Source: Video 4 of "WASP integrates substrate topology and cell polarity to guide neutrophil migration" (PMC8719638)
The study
The authors tag the actin regulator WASP at its own gene in HL-60 cells, a human neutrophil-like line differentiated with DMSO, and film where it goes as the cells migrate on different substrates.

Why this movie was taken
Polystyrene beads on the coverslip are used to push the ventral plasma membrane inward at defined places and with a defined size. Here a WASP knock-in cell, otherwise unmodified in WASP function, migrates over 200-nm beads under an agarose overlay. Gray is endogenous WASP (mNeonGreen2 tag); magenta is the red-fluorescent beads. Where strong gray and magenta overlap, the display looks white or pale pink. Single merged panel, TIRF microscopy, so only the cell surface close to the coverslip is seen. There is no separate membrane marker. The printed clock is min:s and runs from 00:00 to 05:00 over 31 frames, so about 10 s apart. Scale bar 5 µm.

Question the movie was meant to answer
How is WASP distributed relative to the beads beneath a migrating cell, and does this change over time or with position under the cell?

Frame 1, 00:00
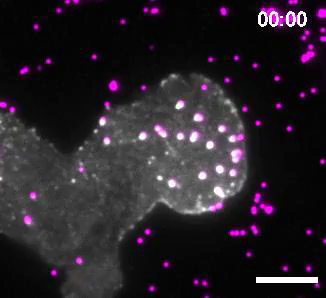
This is a neutrophil-like HL-60 cell squeezed between agarose and coverslip, so its ventral membrane is pressed over 200-nm beads that should each push a small inward dent into it. Neutrophils crawl by polymerising branched actin at the front while actomyosin contracts the rear. WASP, held autoinhibited until Cdc42 and phosphoinositides release it, activates the Arp2/3 complex to nucleate those branches. The experiment asks whether endogenous WASP gathers where the membrane is bent, and whether that depends on position under the cell.

The cell already looks polarised: a broad, rounded lobe, probably the leading end, joins a wider body through a narrower region. WASP is concentrated on most beads under the lobe and the narrower region, which appear nearly white, and along parts of the lobe's margin. Beads under the body carry little WASP, as do a bead near the lobe's upper edge and some at its very rim. Cell-free beads have almost none, so bleed-through is unlikely to explain the signal. Small bead-free WASP puncta may mark natural invaginations; they are probably not clathrin-coated pits, because the same study's two-marker recording shows WASP and clathrin staying apart, with clathrin mostly toward the rear.

Membrane wrapped around a bead could itself raise the signal, but the poor labelling of beads under the body suggests that front-specific recruitment contributes, unless the membrane there hugs beads less closely. Movement must confirm which end leads.

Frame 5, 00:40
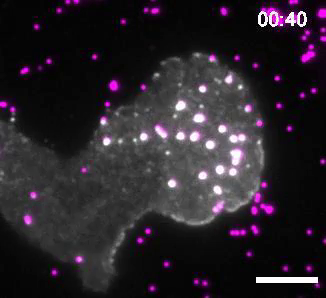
Movement confirms the polarity: the lobe is the front. It advances about 1.5–2 µm in 40 s, while the tail narrows and withdraws, consistent with actin-driven protrusion and rear contraction. As the front rolls over stationary beads, WASP is recruited to them de novo. The bead near the lobe's upper edge, nearly bare at first, is strongly labelled by 00:20, as is one at the front rim by 00:20–00:30. A bead that began just outside the cell is strongly labelled by 00:40, roughly 20–30 s after the edge reached it, but two others passed at about the same time are only partly labelled. Loading therefore lags coverage, probably as membrane settles around the bead and curvature-sensing factors bring in WASP; on reconstituted curved membranes the BAR protein FBP17 clusters the related N-WASP together with Cdc42 (PMC12864879).

At the lower flank the leading edge splits around a close bead pair, leaving a cleft. WASP is brightest at the cleft's inner tip, which reaches another bead, and drops as the cleft shrinks after 00:20. Edge membrane, not only a bead dent, thus supplied some of that signal.

Beads already labelled under the lobe keep their WASP, whereas some bead-free puncta vanish. Beads under the body remain poor in WASP, strengthening the case for front-specific recruitment, although looser wrapping there is not excluded.

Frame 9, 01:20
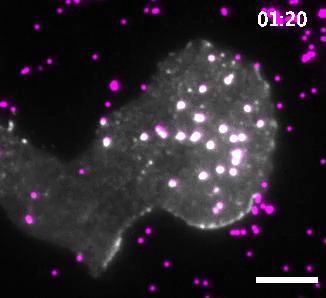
The front keeps advancing, by about 1 µm or slightly more toward its outer and upper sides, and WASP loads each bead only after the leading edge has passed beyond it. Two rim beads that were partly labelled at 00:40 are strongly labelled by 01:10, about a minute after the edge first reached them and well after it had moved beyond them, so the lag varies, perhaps with how quickly the membrane settles around each bead. Another bead at the upper rim fills over the same period. The next beads reached by the edge are still poor in WASP.

Most beads deeper in the lobe keep theirs, probably through sustained local recruitment rather than a brief pulse. At the lower flank, the cleft around the bead pair closes by about 00:50, and the bead that sat at its inner tip loses much of its WASP by 01:20. Part of its early brightness therefore belonged to the edge lining the cleft; reduced retention at the dent itself may also contribute. The flank near the bead cluster gains only about 0.5 µm.

The tail withdraws further as WASP brightens along its inner margin, so WASP is not confined to the front. Membrane folding there could contribute. Body beads remain poorly labelled.

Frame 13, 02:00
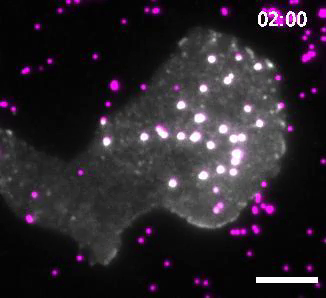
The leading edge advances about another 1 µm, fastest on its upper and outer sides, and WASP again loads beads behind it rather than at contact. Two neighbouring beads both lay just inside the rim at 01:20, yet they load differently: one fills abruptly between 01:40 and 01:50, while the other gains WASP gradually and is largely, though not fully, labelled by 02:00. A third, farther along the outer rim, is only partly labelled at 02:00. Edge arrival alone therefore does not set the time course; local membrane wrapping or activator supply probably does. The edge has since reached two more beads, still poor in WASP.

A bead with almost no WASP appears beneath the front from 01:40. It has probably just entered the TIRF zone, perhaps carried by the cell or engulfed, and may not indent the ventral membrane.

Most older front beads retain WASP, but the fading one near the lower flank loses a little more. As the tail shortens by about 1 µm, the WASP band along its inner margin largely disperses, so that enrichment was transient. The withdrawing tail leaves one body bead outside the cell; those still under the body remain poorly labelled.

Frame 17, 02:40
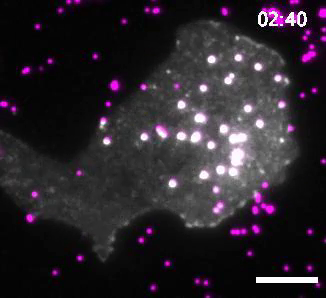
The front keeps recruiting WASP to newly covered dents as it advances roughly another 0.5–1 µm. The gradually loading bead of the earlier pair is full by 02:10. One nearly bare rim bead gains most of its WASP between 02:10 and 02:20 and is strongly labelled by 02:40, as the edge moves past it. The next bead along rises more slowly and is still incomplete, and the outermost, just at the edge, is weakly labelled, so coverage precedes loading but does not fix its timing.

WASP also rises modestly and diffusely around the outer bead cluster from about 02:20. Local activation could cause this, but so could ventral membrane pressed closer to the glass, since there is no membrane marker. Several bead-free WASP puncta brighten at 02:30, one near the outer edge and a few behind the upper lobe. The latter dim partly by 02:40 but do not disappear; they may be natural invaginations.

The fading bead near the lower flank roughly holds its lower level. The WASP-free bead stays in view without gaining WASP. On the trailing side of the narrow region, WASP on the uppermost bead stretches into a short streak behind it along the cell margin, perhaps as membrane begins to draw off the bead. The tail narrows to a point, and body beads remain poorly labelled.

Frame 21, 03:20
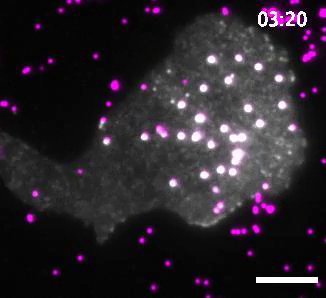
The front recruits WASP to the last poorly labelled dents along its outer rim as it advances about 0.5 µm. The partly filled bead is strongly labelled by about 02:50–03:00. The outermost one stays weak until 03:00, then gains WASP at 03:10 and is strong by 03:20. A bead beside the lower outer cluster, which had sat at the rim since about 00:50 with little lasting WASP, begins loading at 03:00 and is well labelled by 03:20, as the edge finally bulges past it. Passage of the edge beyond the bead, rather than contact with it, seems to permit loading.

Older front beads keep their WASP, whereas a bead-free punctum near the edge holds until 03:00, then fades and is nearly gone by 03:20. Other bead-free puncta behind the upper lobe, present since 02:30, persist. The diffuse WASP rise shifts from the bead cluster toward the edge and becomes more punctate, so it follows the advancing front, though changing membrane contact could contribute.

Farther back, dents begin to lose WASP: an elongated bead pair under the narrow region and the uppermost bead on its trailing margin both dim, as the front moves away from them.

The WASP-free bead jumps forward about 0.7 µm, mostly after 03:10, confirming it is unanchored and probably carried by the cell. The pointed rear projection withdraws about 1.5 µm, and the retreating rear leaves a second body bead outside the cell.

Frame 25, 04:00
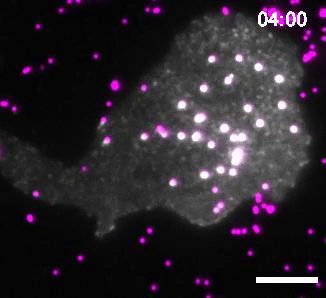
WASP is now lost from dents falling behind the front while dents beneath the front keep theirs. Under the narrow region, the elongated bead pair and both beads on the trailing margin dim together, the upper margin bead most, and the lower-flank bead loses more. The beads themselves stay visible, so they have not simply left the TIRF zone. In another cell from this study, bead-free WASP puncta form at the front and disappear around half the cell's length, so this may be the same front-to-rear rule acting on dents that do not go away. Membrane peeling off the beads remains possible, especially at the margin.

At the front, the outermost dent and the bead beside the lower cluster stay strongly labelled as the outer and upper-outer edge gains about 0.3–1 µm. The upper edge comes up against one more bead, which remains bare. Bead-free WASP near the outer edge becomes less punctate while fine puncta multiply in the upper lobe, probably because activation or membrane contact shifts there.

The WASP-free bead moves on about 0.5 µm and vanishes between 03:30 and 03:40, consistent with transport out of the TIRF zone. One poorly labelled body bead, which had crept rearward before about 02:30, drifts about 0.4 µm forward, so it may be cell-carried and should not count as evidence for front-specific recruitment. Its nearly stationary neighbour now lies close to the rear margin, so it too is weak evidence.

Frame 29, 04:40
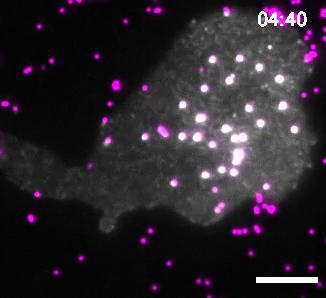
The front recruits WASP to one more dent at its upper edge, but only after a wait. The edge has lain against this bead since about 03:30 with no WASP gathering there; a trace appears at 04:20, the signal is clear at 04:30 and strong on the bead's cell-facing side by 04:40, as the edge beside it moves forward by about 0.5 µm. Membrane has probably covered only part of the bead. In the same study's membrane imaging, WASP coats the cell-facing side of such an open indentation before the membrane closes beneath the bead.

Most front dents keep their WASP. A bead-free punctum nearby has been building since about 04:10 and is brightest at 04:40, perhaps a natural invagination.

Dents under the narrow region continue to lose WASP: the elongated pair and the lower margin bead dim a little more, and the upper margin bead is left with almost none as the trailing margin draws past it.

The rear projection shortens and rounds into a bulb while its WASP-rich tip fades, fitting release of adhesion under contraction. The drifting body bead moves forward another 0.5 µm or so, supporting cell transport. A faint WASP-poor bead appears under the upper lobe only at 04:40, possibly the lost mobile bead re-entering the TIRF zone.

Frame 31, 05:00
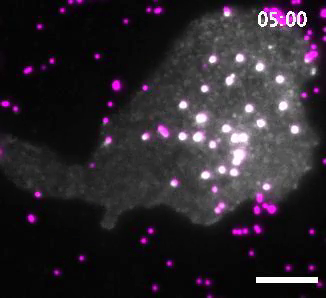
The front sustains WASP at bead-made dents while those left behind it stay depleted. Beads under the lobe remain strongly labelled; the elongated pair under the narrow region dims slightly further, the lower margin bead stays at a reduced level, and the upper one, now at the very edge of the cell, keeps almost no WASP. Position relative to the front, and not the presence of a bead alone, therefore goes with WASP retention.

The bead at the upper edge holds strong WASP on its cell-facing side, so the dent continues to recruit as membrane spreads around it. The bead-free punctum under the upper lobe is dimmer at 04:50 and 05:00 than at 04:40 but is still distinct, so its fate is not seen.

The outer edge gains roughly 0.3 µm. Beside the outer-upper bead cluster it builds a new bead-free WASP patch from 04:50, and the cluster's cell-facing side picks up a little signal; a membrane fold could contribute. At the rear, the bulb shrinks slightly.

The faint WASP-poor bead moves about 0.4 µm and dims, supporting cell transport. Overall, WASP loads onto beads as the front covers them, persists while they lie under the front, and declines as they fall toward the rear or flank. Without a membrane marker, looser wrapping there remains possible.

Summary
Neutrophils crawl by assembling branched actin at the front and contracting the rear; WASP, once released from autoinhibition, activates Arp2/3 to make those branches. Over five minutes this cell's front advanced about 5–8 µm, most toward its upper-outer side, while its tail narrowed and withdrew, leaving body beads behind. At 00:00 WASP already marked most beads under the front but was weak on those under the body. As the edge passed further beads, WASP loaded onto each, roughly 20–60 s after the edge first reached most of them, and later where the edge stalled. The outermost rim bead was weak at 02:40 and strongly labelled by 03:20. Front beads kept WASP for minutes, whereas bead-free puncta lasted tens of seconds to about a minute. From about 02:30, dents some 13–17 µm behind the leading edge lost WASP progressively. These patterns fit bead-induced curvature recruiting and retaining WASP where front conditions permit; actin, WASP activity and curvature were not imaged directly.

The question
WASP is enriched on most beads under the advancing front and weak or absent on those under the body and outside the cell. It is gained as the front covers a bead and declines as the bead falls toward the rear or flank. Compare 00:00, 01:20, 02:00 and 03:20 for loading, and 02:00, 04:00 and 05:00 for loss in the narrow region behind the lobe. The movie answers clearly for distribution, time and position in this one cell, but only partly for cause. Without a membrane marker, membrane peeling off could explain rear loss, and folded membrane could add front signal. The same study's membrane imaging shows membrane closing beneath beads over minutes, so closure of the dent is another possible reason for losing WASP. The brightest beads are near display saturation, so small changes on them would be missed, and some body beads drift and may not indent the ventral membrane.

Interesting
1. Loading follows the edge moving beyond a bead, not touching it. One bead beside the lower outer cluster sat at the rim for about two minutes, and one at the upper edge for nearly a minute, before loading within 10–30 s as the edge moved on. Membrane wrapping or activator supply may be limiting. The delays are clear at 10-s sampling; their cause is not. Faster imaging with a membrane marker and an active-Cdc42 reporter would separate these.

2. At the lower flank the leading edge split around a bead pair, and WASP was brightest at the inner tip of the cleft, on another bead. When the cleft closed by about 00:50 that bead dimmed, and it kept fading slowly afterwards. The cleft's curved edge may recruit WASP as a bead does, or it may simply stack membrane. I am confident of the sequence, unsure of the cause. A membrane marker, and artificial clefts made with micropatterned obstacles, would test it.

3. WASP forms a transient band along the tail's inner margin, bright at 01:20 and largely dispersed by 02:00. It could mark curved retraction folds or simply stacked membrane. The band is clear; its meaning is uncertain. Ratioing WASP to a membrane marker and imaging Arp2/3 and myosin would distinguish them.

